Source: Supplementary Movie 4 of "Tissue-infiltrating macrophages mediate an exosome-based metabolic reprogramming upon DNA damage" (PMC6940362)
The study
The authors use mice in which the DNA repair gene Ercc1 is deleted in the monocyte-macrophage lineage and neutrophils (Lys2-Cre; called Er1F/-). They examine how unrepaired DNA damage affects the macrophages, their membranes and what they release, and whether this affects other tissues. Er1F/+ cells are the controls.

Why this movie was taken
It is one of four live confocal movies comparing control and Er1F/- macrophages; this one shows Er1F/-. The cells are bone marrow-derived macrophages differentiated in culture, transiently transfected with CD9-GFP and imaged 24 h later at 37 °C. Green is CD9-GFP; CD9 is a protein the authors use as a marker of extracellular vesicles and exosomes. Two channels were recorded; the blue dye is not stated for the live imaging (DAPI marks nuclei in the paper's fixed cells). Single panel. Z-stacks of 3-4 sections were taken per time point; the frame interval and scale are not given. A white arrowhead may be drawn on some frames.

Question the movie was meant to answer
What do the cell outline and the CD9-GFP signal of an Er1F/- macrophage do over time?

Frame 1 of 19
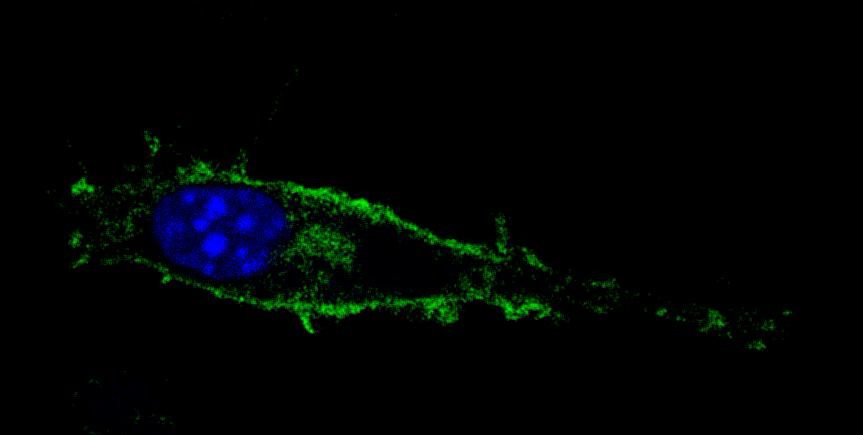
This bone marrow-derived macrophage lacks Ercc1, the partner of the XPF endonuclease, so it cannot properly excise bulky DNA lesions or repair interstrand crosslinks. CD9-GFP lets us follow its membranes: CD9 is a four-pass tetraspanin that, in other cells, sits in the plasma membrane and endosomes and is packaged into exosomes and vesicles budding from the surface. Macrophages normally remodel their surface constantly, as actin pushes out ruffles and filopodia while endocytosis and secretion exchange membrane with the interior. The movie asks whether unrepaired damage changes that activity.

At the start the cell is stretched into a spindle, with its nucleus near the broad end and a long, thin process at the other. The nucleus is smooth and oval with bright chromocentres, the clustered heterochromatin typical of mouse cells, so it shows no sign of apoptotic fragmentation. Most CD9 lies along the plasma membrane, which already bears short spikes and ruffled patches. A second, granular pool beside the nucleus is probably Golgi and endosomal, partly newly made protein after transfection. CD9 is patchy along the thin process, where the membrane may leave the optical sections. One frame cannot show which protrusions are growing or whether any vesicles are being released.

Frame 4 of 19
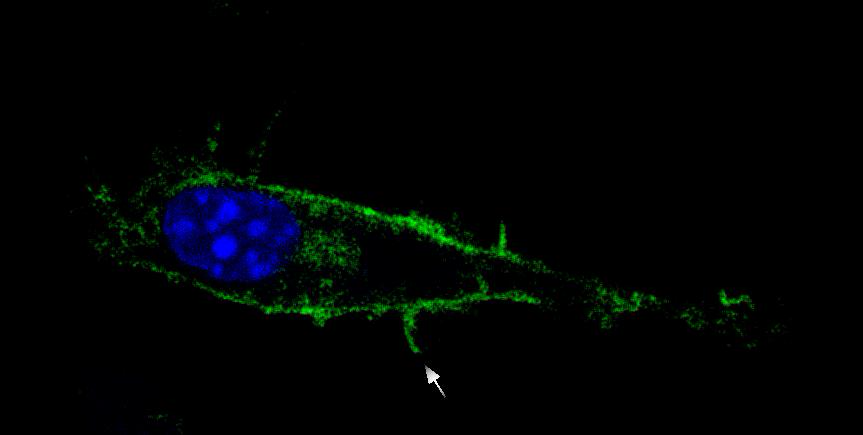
The macrophage is remodelling its surface locally, pulling in one protrusion while extending another. On the lower flank, the spike nearest the perinuclear CD9 pool shortens to a stub. Farther toward the thin process, a faint finger appears beside a ruffle, is reduced to a short tuft, then stands out as a curved projection about a third of the nucleus's length (arrowhead). Its apparent regrowth takes a single frame step, although it could also have tilted out of the optical sections and back.

CD9 runs along this projection and joins the flank membrane, so it is an extension of the cell surface rather than a released vesicle. Actin polymerisation probably drives it, as in filopodia, with retraction following when assembly slows; actin is not labelled here. The spike at the neck persists, so protrusions differ in stability. The nucleus stays intact and the perinuclear pool remains, with no visible traffic linking it to the new projection.

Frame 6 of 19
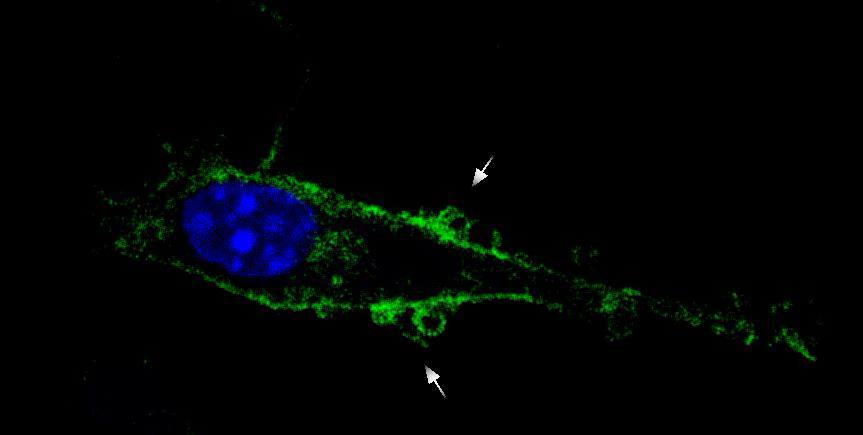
The macrophage is curling its surface projections into loops, most clearly on the lower flank. There, the curved projection first shortens and thickens, and one frame later a CD9-lined ring with a dark centre, about a quarter of the nucleus's length across, sits against the membrane beside a dense CD9 clump. On the upper flank, a new hooked spike becomes a less complete loop. This sequence fits ruffles folding back to enclose fluid, as in macropinocytosis, although a bleb or budding vesicle could look similar in section. The lower ring still touches the flank, so neither uptake nor release is shown. The earlier filopodium reading now looks less certain: the projection may have been a ruffle sheet seen edge-on.

The cell body is also shifting toward the thin process. Over two frame steps the nucleus advances about a seventh of its length, the CD9-bearing margin of the broad end draws in by a similar amount, and CD9 appears farther along the process. The lower-flank site does not move with them, so whole-cell drift is a poor explanation; forward movement with retraction at the broad end fits better. The neck spike shortens, while a long spike stands clear above the nucleus. The nucleus remains intact, so this remodelling is not accompanied by visible nuclear breakdown.

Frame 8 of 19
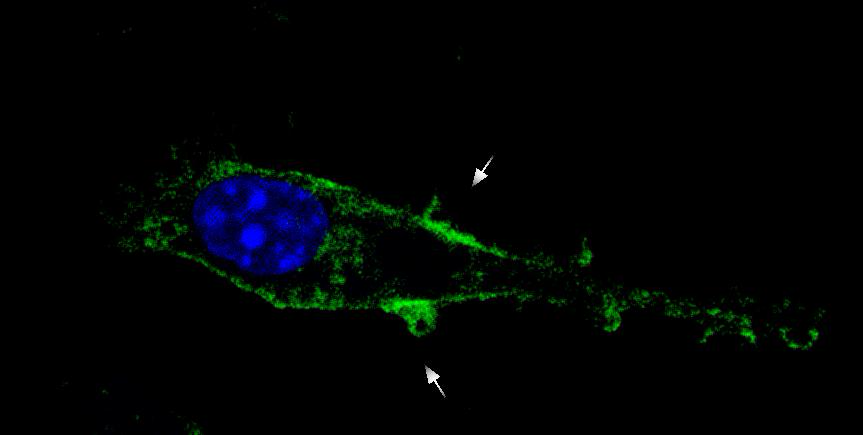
The macrophage keeps folding and retracting its surface, and neither loop beside the arrows completes visible uptake or release. The upper loop opens into a short spike while CD9 stays concentrated along the flank beneath it, suggesting it was an unsealed ruffle whose membrane was largely reabsorbed into the surface. On the lower flank, the ring's dark centre narrows and a fold extends outward. One frame later, a small ring caps a broad, CD9-rich base, perhaps because that fold has curled over. It remains attached, with no matching vacuole inside the cell, so an abortive macropinocytic cup or a bud that has not detached both remain possible.

The thin process is active too: two projections rise and shorten, the lower one curling, while CD9 at its tip bends into an open ring. Meanwhile, the long spike above the nucleus disappears from the sections. The intact nucleus has now advanced about a fifth of its length since frame 4, and the broad end's margin has drawn in almost as far, its CD9 patches thinning. The lower-flank fold still sits close to where the first projection stood, so the nucleus and broad end are probably moving past a flank that stays in place, rather than the whole cell drifting.

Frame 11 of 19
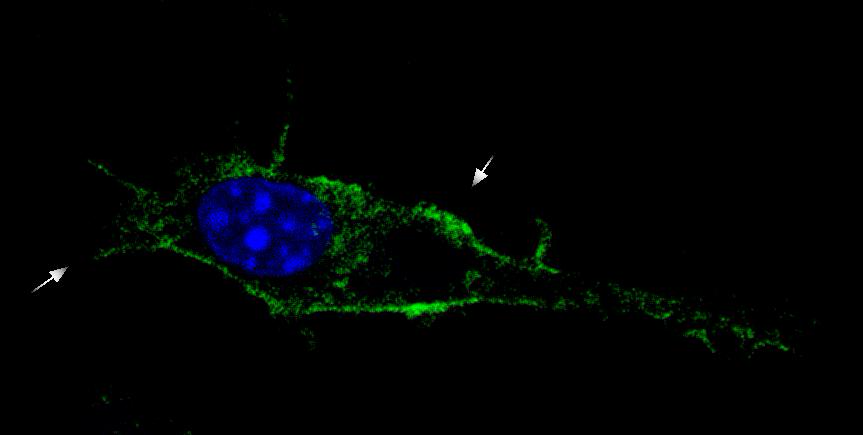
The macrophage takes its flank folds back into the surface while the broad end, after drawing in, puts out fine projections. The lower ring collapses into a ragged fold within one frame, then flattens into a CD9-rich thickening that thins. No vacuole appears inside and no matching ring outside, which favours a fold or failed macropinocytic cup over a sealed vesicle. The upper spike first grows, then subsides into a rounded bulge, so CD9-dense membrane remains at both sites, perhaps still ruffling. Faint CD9 specks below the flank lie closer to the nucleus than the ring did and could be the end of a projection outside the sections, so they do not establish release.

By frame 9 the broad end has lost nearly all its outlying CD9. Two thin projections then become clear there, the lower one near the new arrow, and reach about as far out as the margin lay at frame 4. They are probably new pseudopodia, although retraction fibres left at the old margin and gaining CD9 could look alike. A curved spike rises at the neck. The spike above the nucleus returns near its old site, so its earlier loss may have been a focus effect. With outgrowth at the broad end and little further nuclear shift, the movement toward the process has paused.

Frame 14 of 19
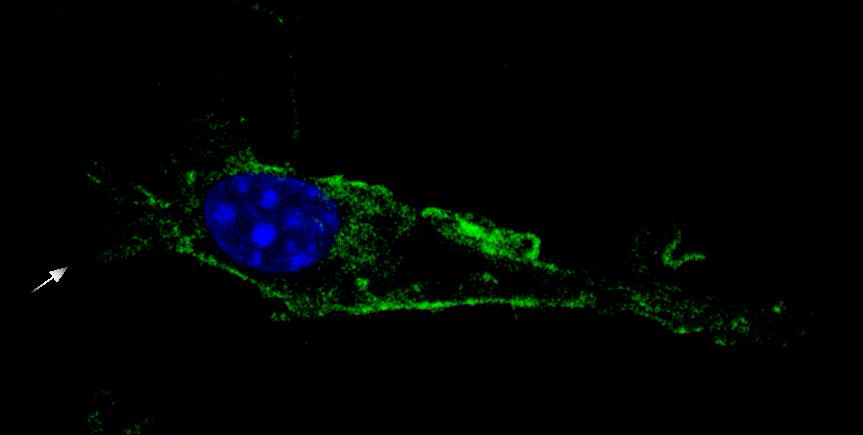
The macrophage relaunches ruffling at the upper flank, where the CD9-rich bulge throws up a wide arch within one frame. The arch spans a dark space and its far side comes down close to the neck spike, which curls back toward it. One frame later, a small ring fills the site between them, so the two folds have probably met; the ring then shrinks against a thick CD9 band. This repeated activity supports the bulge being a ruffling site, probably driven by local actin assembly. The ring may be a macropinocytic cup closing or folds collapsing together, but no separate vacuole moves inward.

Beyond the neck, a bent CD9-lined strand becomes clear above the thin process, with no visible connection to it. It could be shed membrane, but a projection whose base lies outside the sections is equally possible. It is unlikely to be the neck spike cut loose, because the ring's outer wall now stands where that spike stood and faint CD9 was already near the strand's site.

Meanwhile, the lower thickening levels out and the broad-end projections fade into fragments, so ruffling is now concentrated on the upper flank. The nucleus stays intact.

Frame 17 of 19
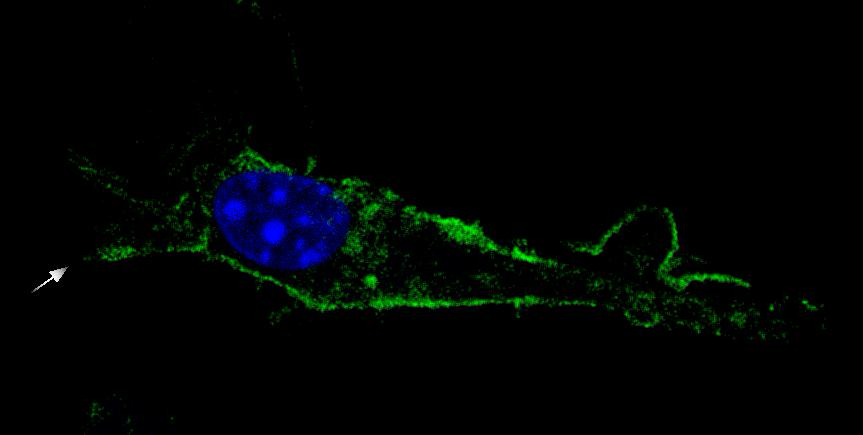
The macrophage shifts its ruffling from the upper flank to the thin process, where the bent strand lengthens over two frames and then, within one frame step, becomes part of a CD9-lined arch about half the nucleus's length across. This growth makes shed membrane an unlikely reading of the strand. It more likely marks the edge of a large ruffle rising through the sections, probably pushed by actin, although its feet do not visibly join the cell and nothing shows it enclosing fluid.

The upper flank's ring briefly gives way to two small folds, which then settle into a CD9-dense band. A small loop also forms under the process and becomes less complete. At the broad end, both projections sharpen and reach farther out, and the lower one fills with CD9 (arrow), while the nucleus moves the opposite way. Their earlier fading was therefore not lasting retraction, and the lower one now looks more like a growing pseudopodium than a fibre left behind.

Above the nucleus, a long fibre joins the cell margin at frame 16; one frame later a stub and the fainter distal fibre are separated by a gap, probably where it leaves the sections. A compact CD9 spot inside the cell persists near the lower flank, possibly an endosome, without visible fusion or release. The nucleus remains intact.

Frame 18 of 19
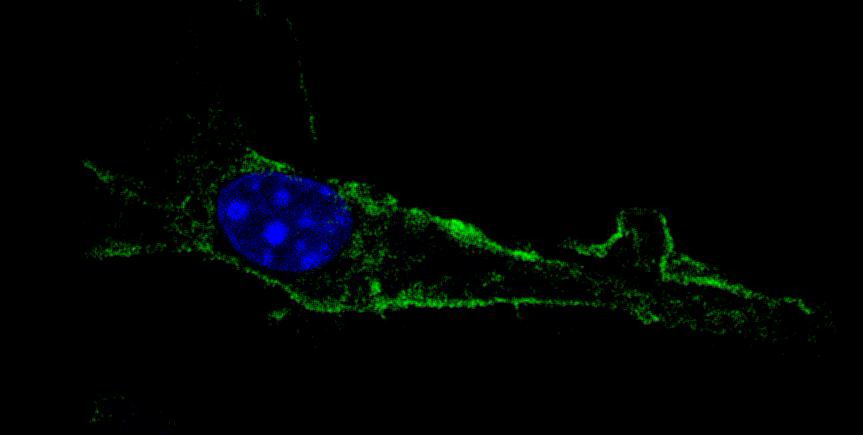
The macrophage is narrowing the large ruffle above its thin process: both sides of the arch move inward by a similar small distance within one frame step, closing its middle by about a quarter. Its height is unchanged, so it is folding or closing rather than sinking back. Its top becomes fainter, and short folds appear inside the near side and at the far base. CD9 now runs from that base along the process's upper edge almost to the tip, so the arch looks continuous with the cell surface. This further weakens the shed-membrane reading. The narrowing could be a ruffle folding back or a cup starting to close, but no sealed vacuole is visible.

The small loop under the process collapses into a compact CD9 patch, again without visible release. Above the nucleus, the stub disappears while the distant fibre becomes clearer, consistent with one fibre crossing the sections. The broad-end projections stay extended, though slightly shorter.

The internal CD9 spot elongates and lies slightly closer to the lower flank, perhaps an endosome nearing the membrane, but fusion is not shown. The nucleus stays intact.

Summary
This Ercc1-deficient macrophage remodelled its surface throughout the movie; times are frame numbers because the interval is not given. CD9-GFP stayed mainly in the plasma membrane, with a smaller granular pool beside the nucleus, probably Golgi and endosomes. Actin, unlabelled here, probably pushed the membrane out, and folding or retraction brought it back. The cell began as a spindle with short spikes (frame 1). By frame 6, CD9-lined loops stood on both flanks; by frame 11 they had collapsed into CD9-dense membrane. The broad end drew in until frame 9 and then grew two projections, probably pseudopodia, which reached farther out by frames 16–17. The upper flank ruffled again around frames 12–14. A strand above the thin process grew into a large arch by frame 17, which narrowed at frame 18. The nucleus moved almost half its length toward the process, fastest around frames 4–7, but stayed oval and intact. The cell therefore kept an active surface without visible apoptotic breakdown.

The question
The movie answers this partly. The outline is restless: spikes, folds and loops form and subside within a few frames, while pseudopodia appear gradually at the broad end. CD9-GFP follows these structures, concentrating at ruffling sites and lining the loops (frame 6), the upper-flank ring (frames 13–14) and the arch (frames 17–18). This fits ruffling with possible macropinocytic cups, but no sealed vacuole is seen moving inward. Vesicle release is not shown either, and single exosomes are too small to resolve. In the two control movies the nucleus moves only about a twentieth of its length and the cell keeps its overall shape, against almost half here and a quarter in the other Er1F/- movie. One control still folds and extends parts of its margin. Four cells, unknown intervals and different CD9 levels cannot show that DNA damage causes the difference.

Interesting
First, the broad end retracted as the nucleus advanced (frames 1–9), then extended the opposite way while the nucleus kept moving. The lower-flank ruffling site stayed nearly in place over frames 4–12, so drift of the field is an unlikely cause. The nucleus may be pulled within a partly attached outline; moderate confidence. Longer imaging with substrate marks and labelled microtubules, plus myosin II or dynein inhibition, would test this.

Second, the upper flank ruffles repeatedly near one CD9-rich patch (frames 6 and 12–15), suggesting a lasting signalling site or simply a membrane reserve; moderate confidence. In macrophages, blocking PI3K stops cup closure but not the ruffle closure that forms the cup (PMC4310286), so it would test uptake rather than the site. Imaging Rac activity and actin with fluid-phase dextran, then inhibiting Rac, would address both.

Third, a thin CD9-bearing fibre above the nucleus recurs until frame 18. From frame 6 its base travels with the cell while its distal bend stays put, so it swings like a tether held at its far end. A retraction fibre or a link to another cell fits this better than a freely growing filopodium; moderate confidence. A wider field, deeper stacks and cutting it by laser would help.

